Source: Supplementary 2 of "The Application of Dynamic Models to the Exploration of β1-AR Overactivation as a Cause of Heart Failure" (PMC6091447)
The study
The authors isolate heart muscle cells (cardiomyocytes) from newborn rats (0–3 days old), culture them in 6-well plates, expose them to the β1-adrenergic receptor agonist isoprenaline, to autoantibodies against that receptor (β1-AA) or to control IgG, count contractions, and use the counts to fit mathematical models of receptor signalling.

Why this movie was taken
It documents the cell preparation and the counting of contractions. It is a single-panel transmitted-light view with no fluorescent marker; the pink-purple tint is not explained as a stain, and the black side bars are not part of the field. In the methods, isolated single cells or groups of cells are watched under an inverted microscope or a live-cell workstation (63-fold magnification is stated for the latter). Which setup and treatment, if any, apply here is not stated. No clock, frame interval or scale bar is given.

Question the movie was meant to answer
Do the cultured cells or cell groups move or change shape over time, and if so which ones, and with what timing?

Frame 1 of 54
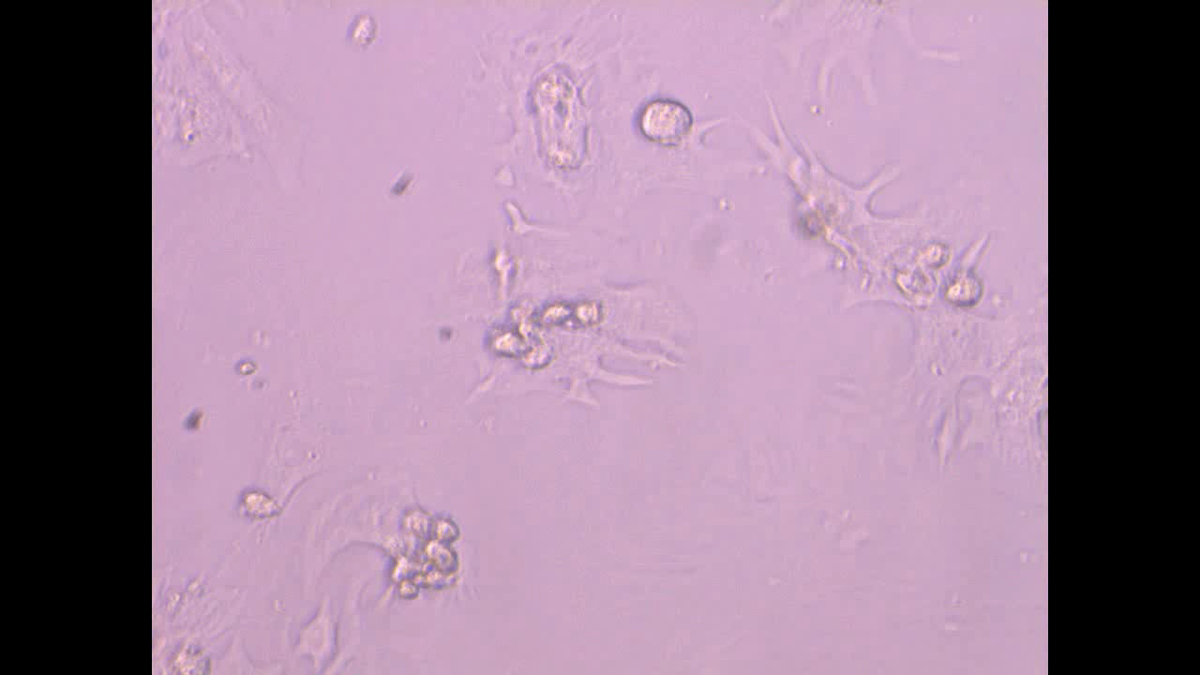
This is a sparse culture of newborn rat heart cells, in which cardiomyocytes that can beat on their own probably sit among fibroblasts, though no marker separates the two. The cells have gripped the dish to different degrees. Thin, spread cells extend pointed processes, most clearly beside the central cluster and in the branched group to its upper right, while compact, refractile cells sit rounded singly or in small clumps. The rounded ones may be poorly attached, contracted or dying; shape alone cannot say which.

In neonatal cardiomyocytes generally, spontaneous depolarisation opens L-type calcium channels, the entering calcium releases more from the sarcoplasmic reticulum, and the sarcomeres shorten until calcium is pumped away. Gap junctions let touching cells beat together, whereas islands separated by bare dish, as many are here, could keep independent rhythms. β1-receptor activation raises cAMP and activates PKA, which speeds and strengthens this cycle; the study counts beats to read that signalling, but the treatment here is unknown.

One still cannot show whether any cell is contracting. The test is whether a cell or clump repeatedly shortens and returns, dragging its attached processes, while neighbouring islands stay still or keep different timing.

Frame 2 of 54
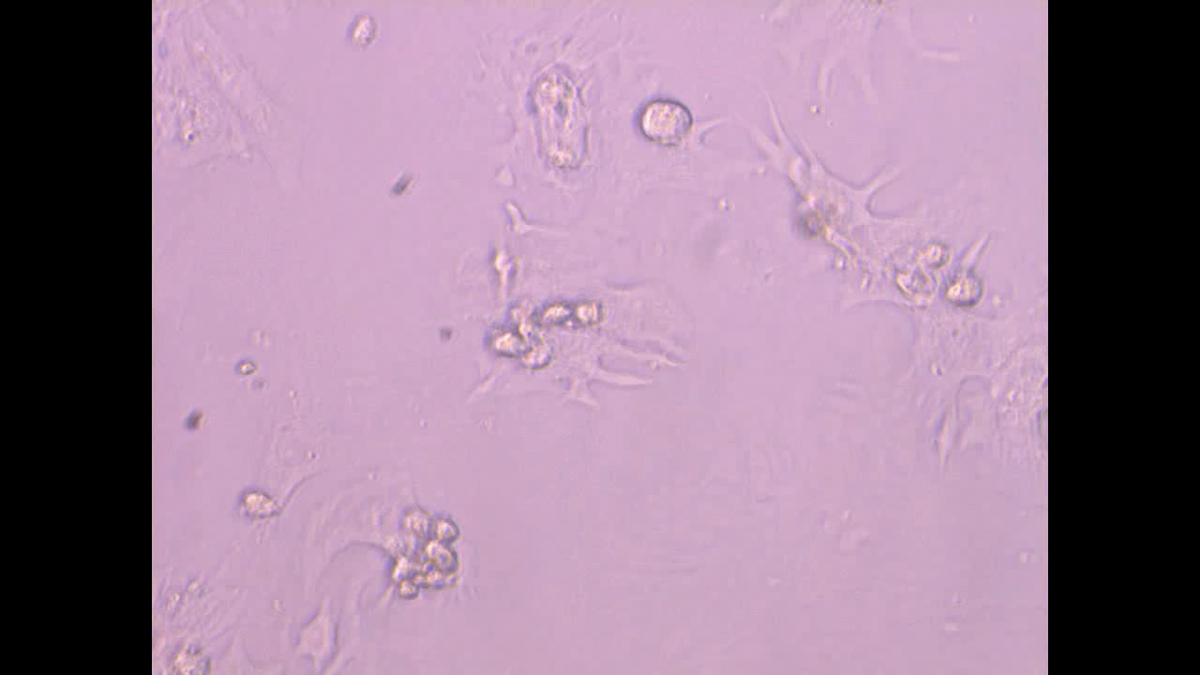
The cells show nothing new here, because frame 2 is probably the same picture as frame 1 shown again. The rounded clumps, the spread cells and their pointed processes, and the lone rounded cell with its curved tail beside the lower clump match their earlier outlines exactly; the faint differences in bare areas of dish are no more than compression flicker.

This stillness therefore does not mean the cells are resting. Neonatal cardiomyocytes generally spend part of each cycle relaxed, with calcium pumped back into the sarcoplasmic reticulum and the sarcomeres at rest length while the membrane drifts toward its next threshold, but a repeated picture cannot show whether these cells are in that pause, mid-twitch, quiescent or non-contractile fibroblasts. It gives a starting shape against which a later twitch can be judged, not a known resting shape.

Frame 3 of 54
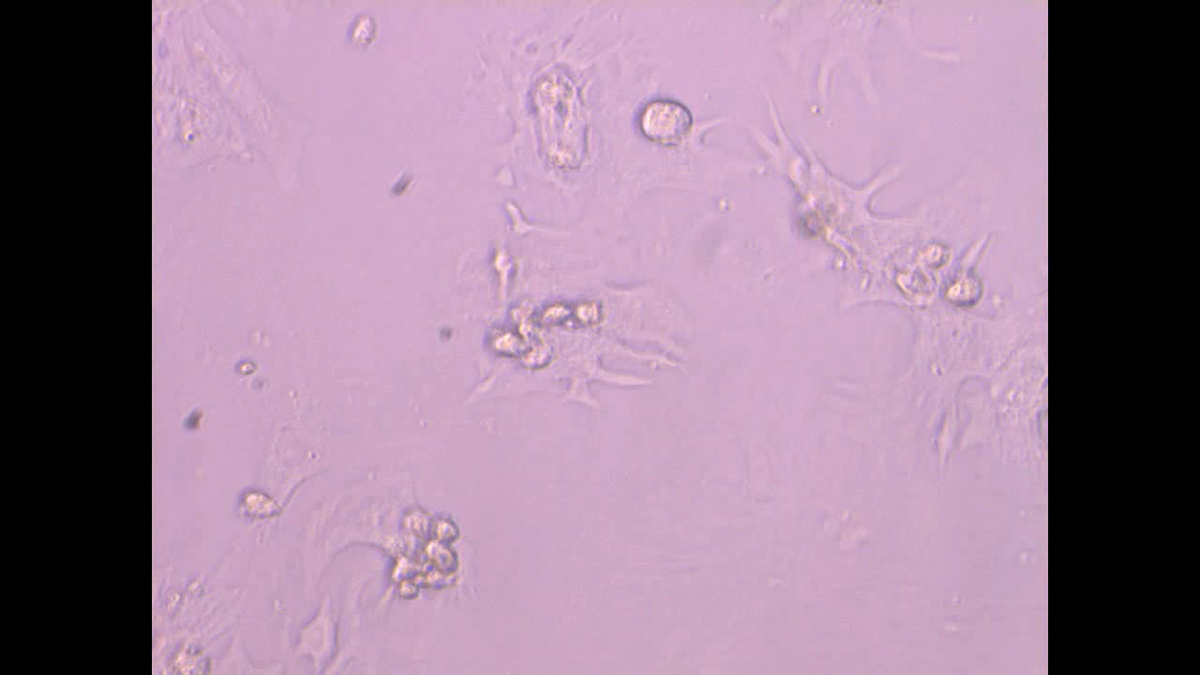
The cells again keep exactly the frame 1 picture, so this frame adds no new observation of them. In the central cluster, where a twitch should show best because thin processes anchor the spread cell to the dish, the rounded cells keep their spacing and the process tips hold their positions. The lower clump, the branched group and the isolated rounded cells match too, and the slight differences in texture are no larger than flicker.

A contracting cardiomyocyte would be expected to pull its attached processes inward or shift the rounded cells riding on it. No such shift appears, but a repeated picture cannot rule one out. These frames say nothing yet about diastole, beating rate, which cells are cardiomyocytes, or any β1-receptor effect.

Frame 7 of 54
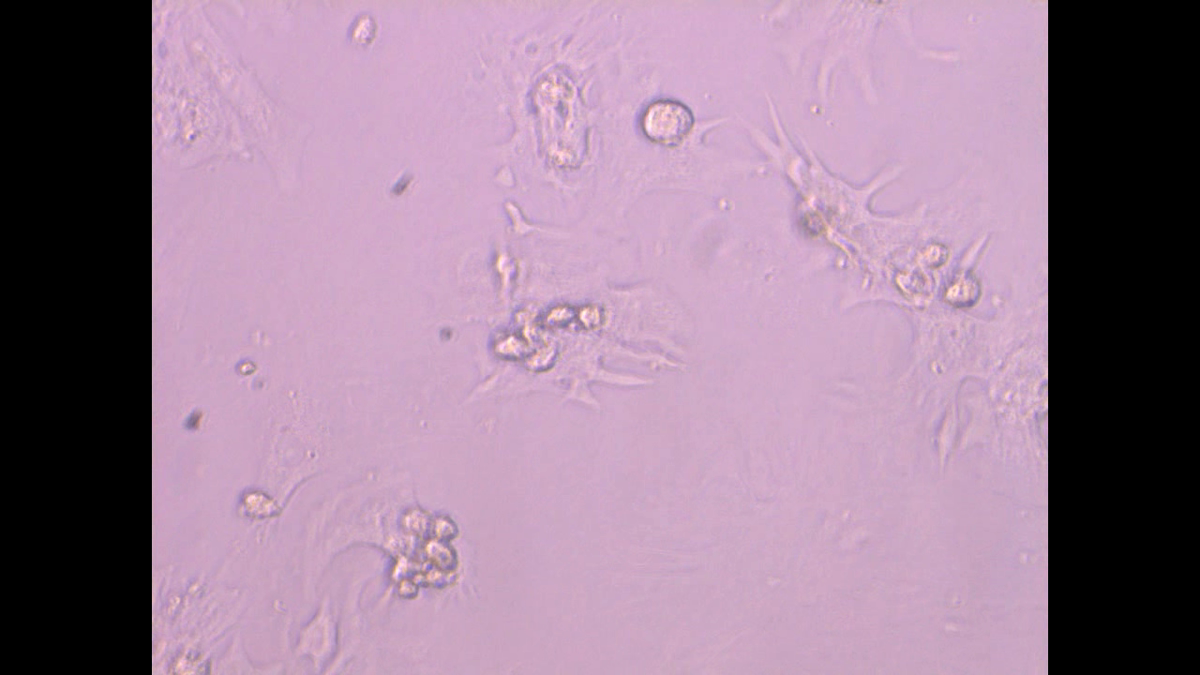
The central cluster makes the first clear movement of the movie, probably a contraction, and it is not alone. Frames 1 to 6 repeat one picture; in the new one at frame 7 the cluster's rounded cells have shifted together toward the spread cell beside them, by about a tenth of the large round cell's width, while that cell's pointed process tips stay fixed to the dish. The far end moves slightly more than the pair nearest the tips.

The likely source is the spread cell: if it is a cardiomyocyte, calcium release would let its sarcomeres shorten against the anchored tips and carry the rounded cells inward. The rounded cells could be contracting too or simply riding along.

The large round cell also edges toward its neighbouring process, the branched group shifts slightly inward, and a granular patch at the field edge beyond the lower clump moves outward as far as the cluster does. The lower clump barely moves, and the lone tailed cell and small particles stay put, so this is local pulling in several islands rather than stage drift. Only the two positions are recorded, so the speed is unknown and a return is needed to confirm a beat.

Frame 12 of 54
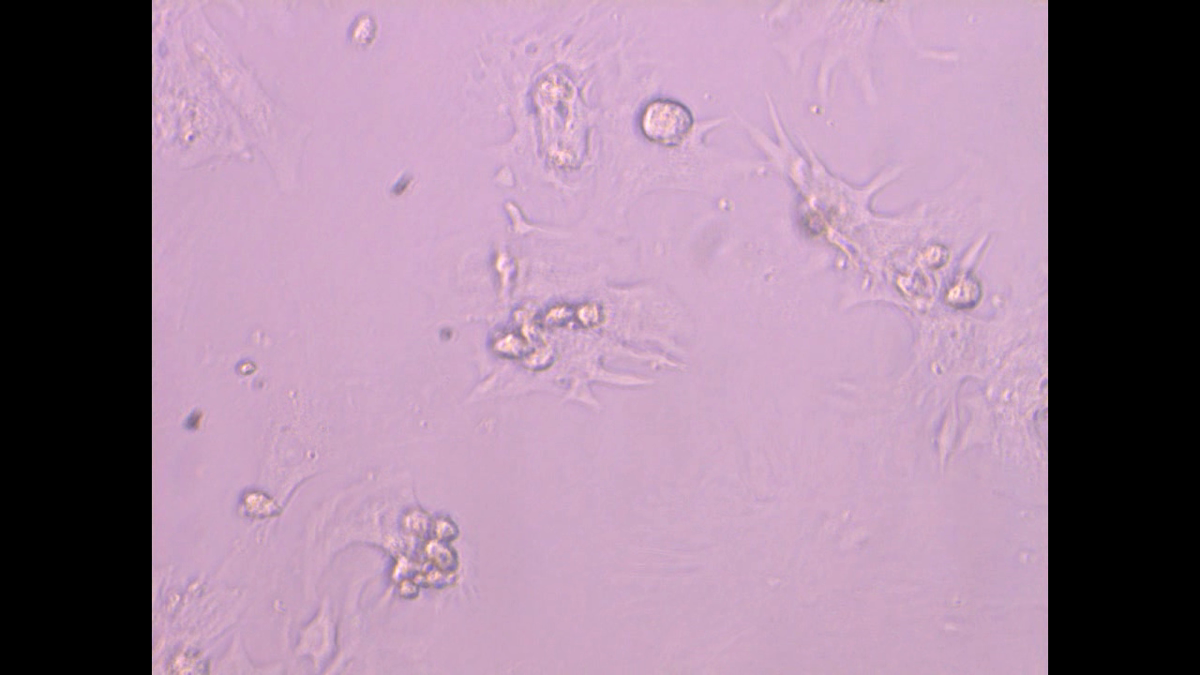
The central cluster probably begins to relax. Frames 7 to 11 repeat one picture; in the new one at frame 12 its rounded cells have gone back about 40 to 50 per cent of the distance they moved at frame 7, away from the spread cell, while that cell's process tips remain fixed. If this is a beat, SERCA would be returning calcium to the sarcoplasmic reticulum while sodium-calcium exchange exports some, letting cross-bridges detach and the stretched cell body and its attachments recoil.

Other islands reverse too: the large round cell backs away from its neighbouring process, the branched group's rounded cells shift outward, and the granular patch at the field edge comes partly back. The lower clump moves hardly at all and the isolated cells stay still, which again argues against stage drift.

Reversal in several separate groups fits contraction and relaxation better than passive slip. A repeat of the same paired movement would be stronger evidence. No rate or β1-receptor effect can be read, because whatever the cells did between the two pictures went unrecorded.

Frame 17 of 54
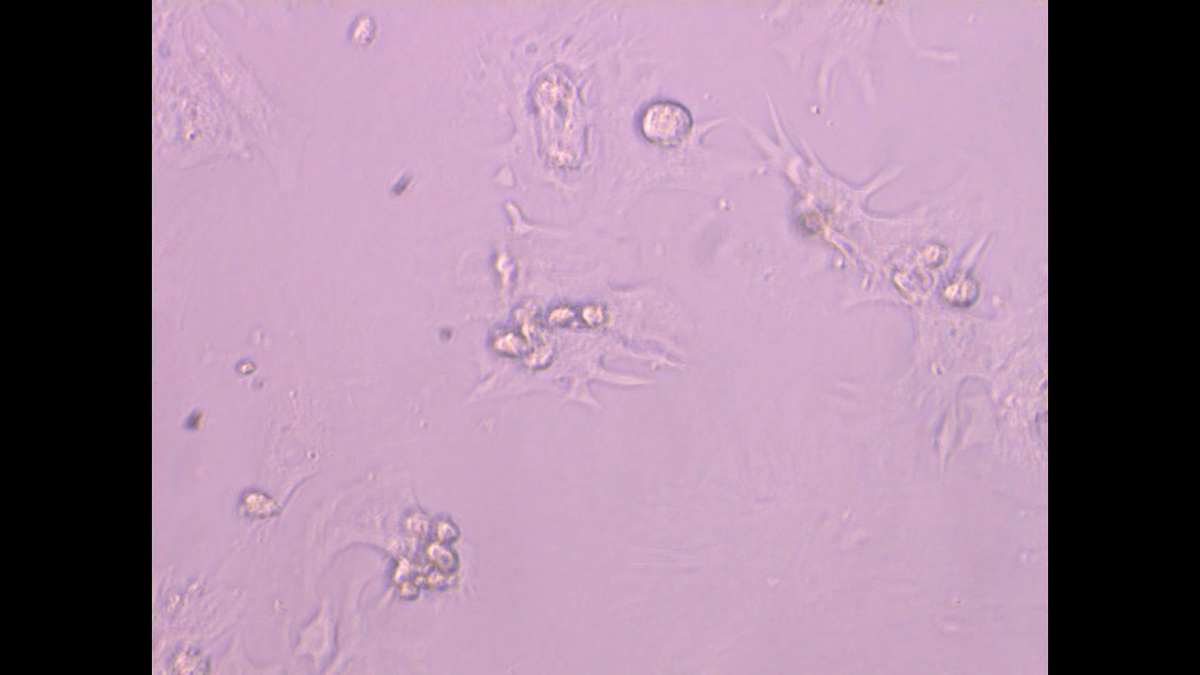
The central cluster is pulled again, but unevenly. In the new picture at frame 17 the paired rounded cells nearest the spread cell's anchored tips have moved strongly toward those tips, by nearly a tenth of the large round cell's width, while the cells at the far end barely shift. The clump is therefore stretched rather than carried as one, as if the tip-bearing part of the spread cell shortened alone or some rounded cells pulled themselves. A second pull toward the tips favours repeated sarcomere shortening, presumably driven by a fresh calcium release, over a single passive slip.

Other cells move too: the branched group shifts toward the centre of the field, the large round cell moves toward the thin cytoplasm below it, and the lower clump edges away from its curved neighbour, while several isolated cells stay put. These differing directions argue against stage drift and suggest that each group is pulled by its own attachments.

Finding several islands displaced in one picture could reflect electrical coupling through thin, barely visible cells, or independent beats that happen to coincide. New positions have appeared only at frames 7, 12 and 17, with repeats between, so neither synchrony nor a beat period is established.

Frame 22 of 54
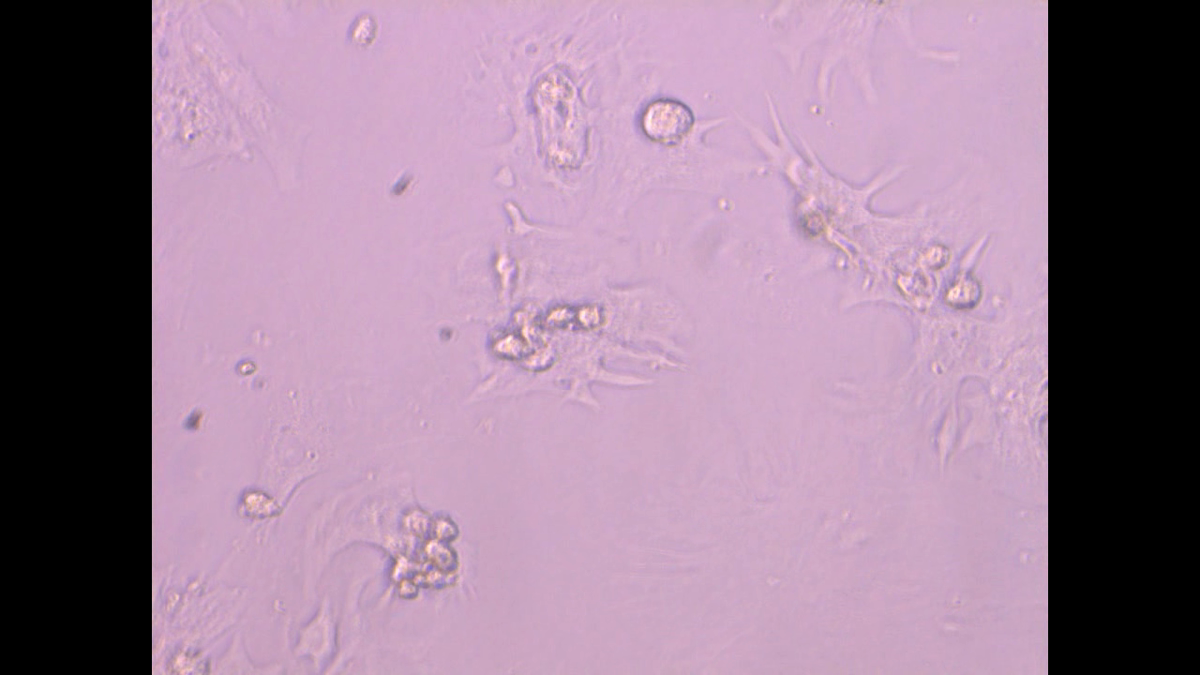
The cell groups probably relax between the pictures at frames 17 and 22; the frames between only repeat the first. By frame 22 the rounded cells of the branched group sit back outward and the lower clump returns toward its curved neighbour, each reversing its earlier shift, while the isolated cells near the left edge stay put. The large round cell also reverses, moving back from the thin cytoplasm below it and slightly toward its neighbouring process. Opposite reversals in separate groups suit elastic recoil as calcium is cleared and cross-bridges detach, rather than stage drift.

The central cluster is less simple. Its paired rounded cells move back from the tip-bearing end of the spread cell, but the cells at the other end dip slightly toward the spread cell body, bringing the two ends closer and undoing the stretch seen at frame 17. They are therefore not one passive load; the spread cell may be shortening unevenly, or some rounded cells may pull themselves.

The out-and-back movement strengthens the case for beating. With one picture about every five frames, beat duration and coupling between groups remain unproven.

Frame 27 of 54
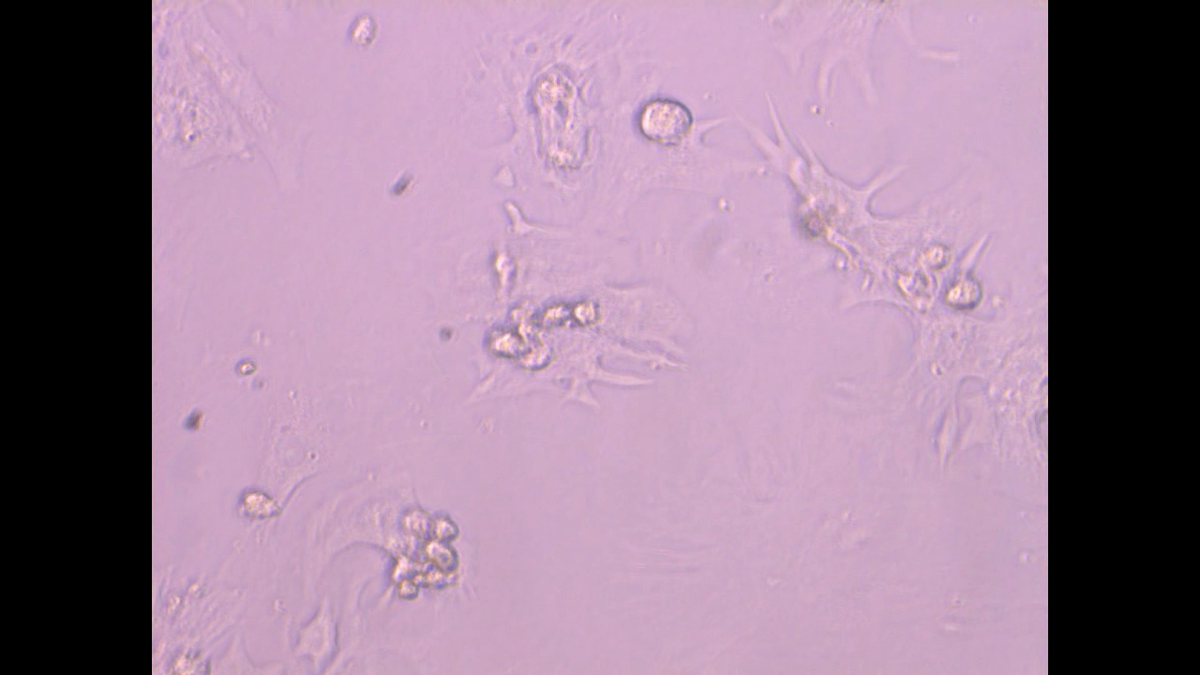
The central cluster probably relaxes further. In the new picture at frame 27 both ends have moved together away from the spread cell's process tips, which stay anchored. This also undoes the dip seen at frame 22 and brings the rounded cells back close to their frame 1 positions, suggesting the spread cell is lengthening elastically as calcium falls and cross-bridges detach, carrying the rounded cells back as a load.

The large round cell shifts the same way, away from its neighbouring process, which stays fixed. Thin cytoplasm linking it to the cluster could transmit the pull, or it may be recoiling on its own attachments. The granular patch at the field edge beyond the lower clump moves outward, toward where it sat at frame 7, when the cluster was drawn in; the two now pair opposite postures, so they do not keep one phase. The branched group and lower clump barely change, so the cluster is not moving in step with every island.

Reversal along one axis favours beating over one-way slip. New pictures have so far come about every five frames, so a whole beat could pass unseen between them and no rate can be read.

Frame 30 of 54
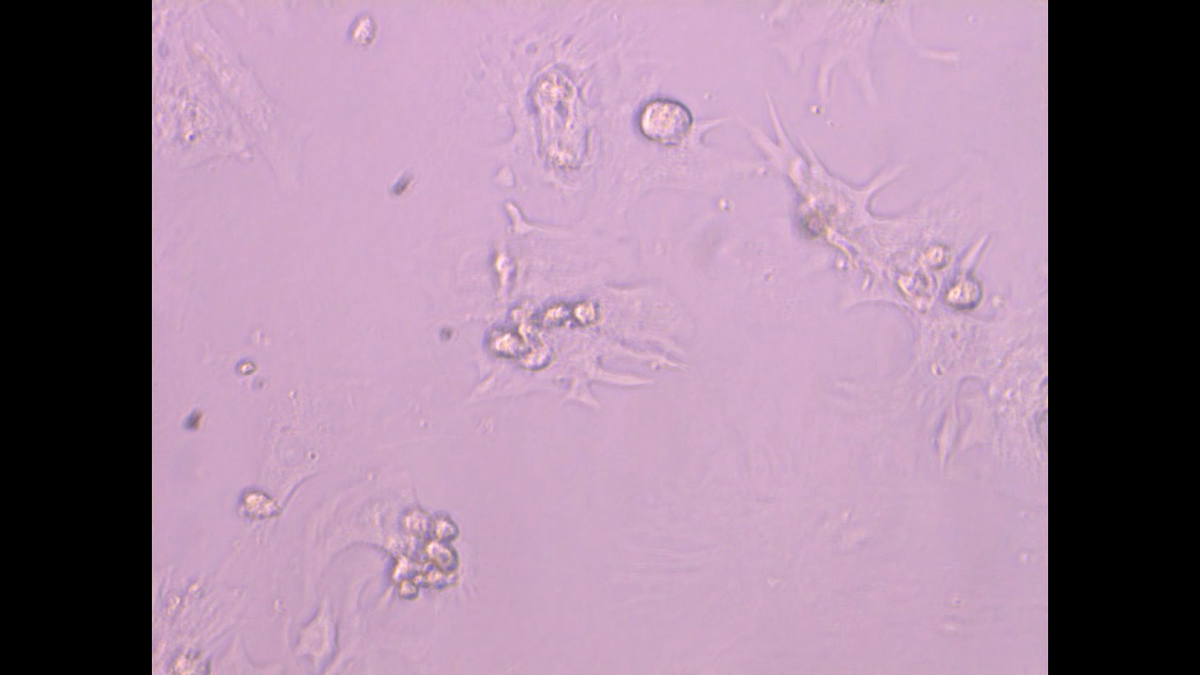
The cells show nothing new in this interval, because frames 27 to 30 repeat one picture. The central cluster keeps the drawn-back position it reached at frame 27, with its rounded cells level and the spread cell's process tips fixed, and the large round cell, branched group and lower clump match as well. The posture itself could be diastolic, with cytosolic calcium low and few cross-bridges attached, since it lies close to where the cluster began, but the repeat is no evidence that the cells stayed there, and no resting time can be read.

The thin cell beside the rounded cell with the curved tail is more informative over the pictures so far: its oval nucleus and surrounding granules have hardly shifted while the nearby islands moved back and forth. It may be a fibroblast or a quiescent cardiomyocyte; stillness in a few pictures cannot separate them. A renewed pull of the central cluster toward the anchored tips would be the next evidence for beating.

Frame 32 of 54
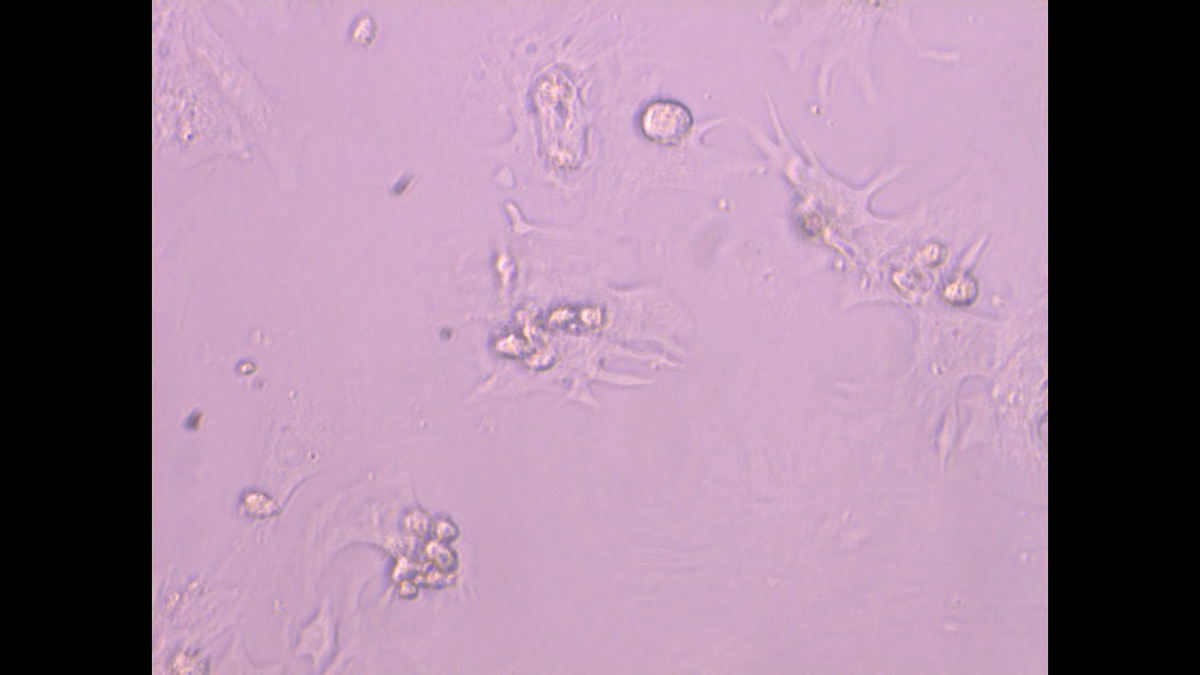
The central cluster probably contracts again: by frame 32 its rounded cells have shifted together toward the spread cell's process tips, which stay anchored, undoing the frame 27 relaxation. Another pull along this axis makes repeated sarcomere shortening, presumably driven by a new calcium release, more likely than passive slip. The paired cells nearest the tips move more than those at the far end, by about an eighth of the large round cell's width against a tenth, which suggests uneven shortening.

The branched group's rounded cells shift toward the centre of the field almost as far, as at frame 17, and the flat granular sheet beside that group shifts too. The large round cell edges only slightly toward its neighbouring process and the lower clump stays nearly still. Two separated groups pulling inward again could reflect coupling through thin, barely visible cells or coincident independent beats.

Every movement since frame 7 has appeared at a five-frame step (7, 12, 17, 22, 27, 32), so the video samples the cells only that often here. Whole beats may have been missed between pictures, and the step is not a beat period.

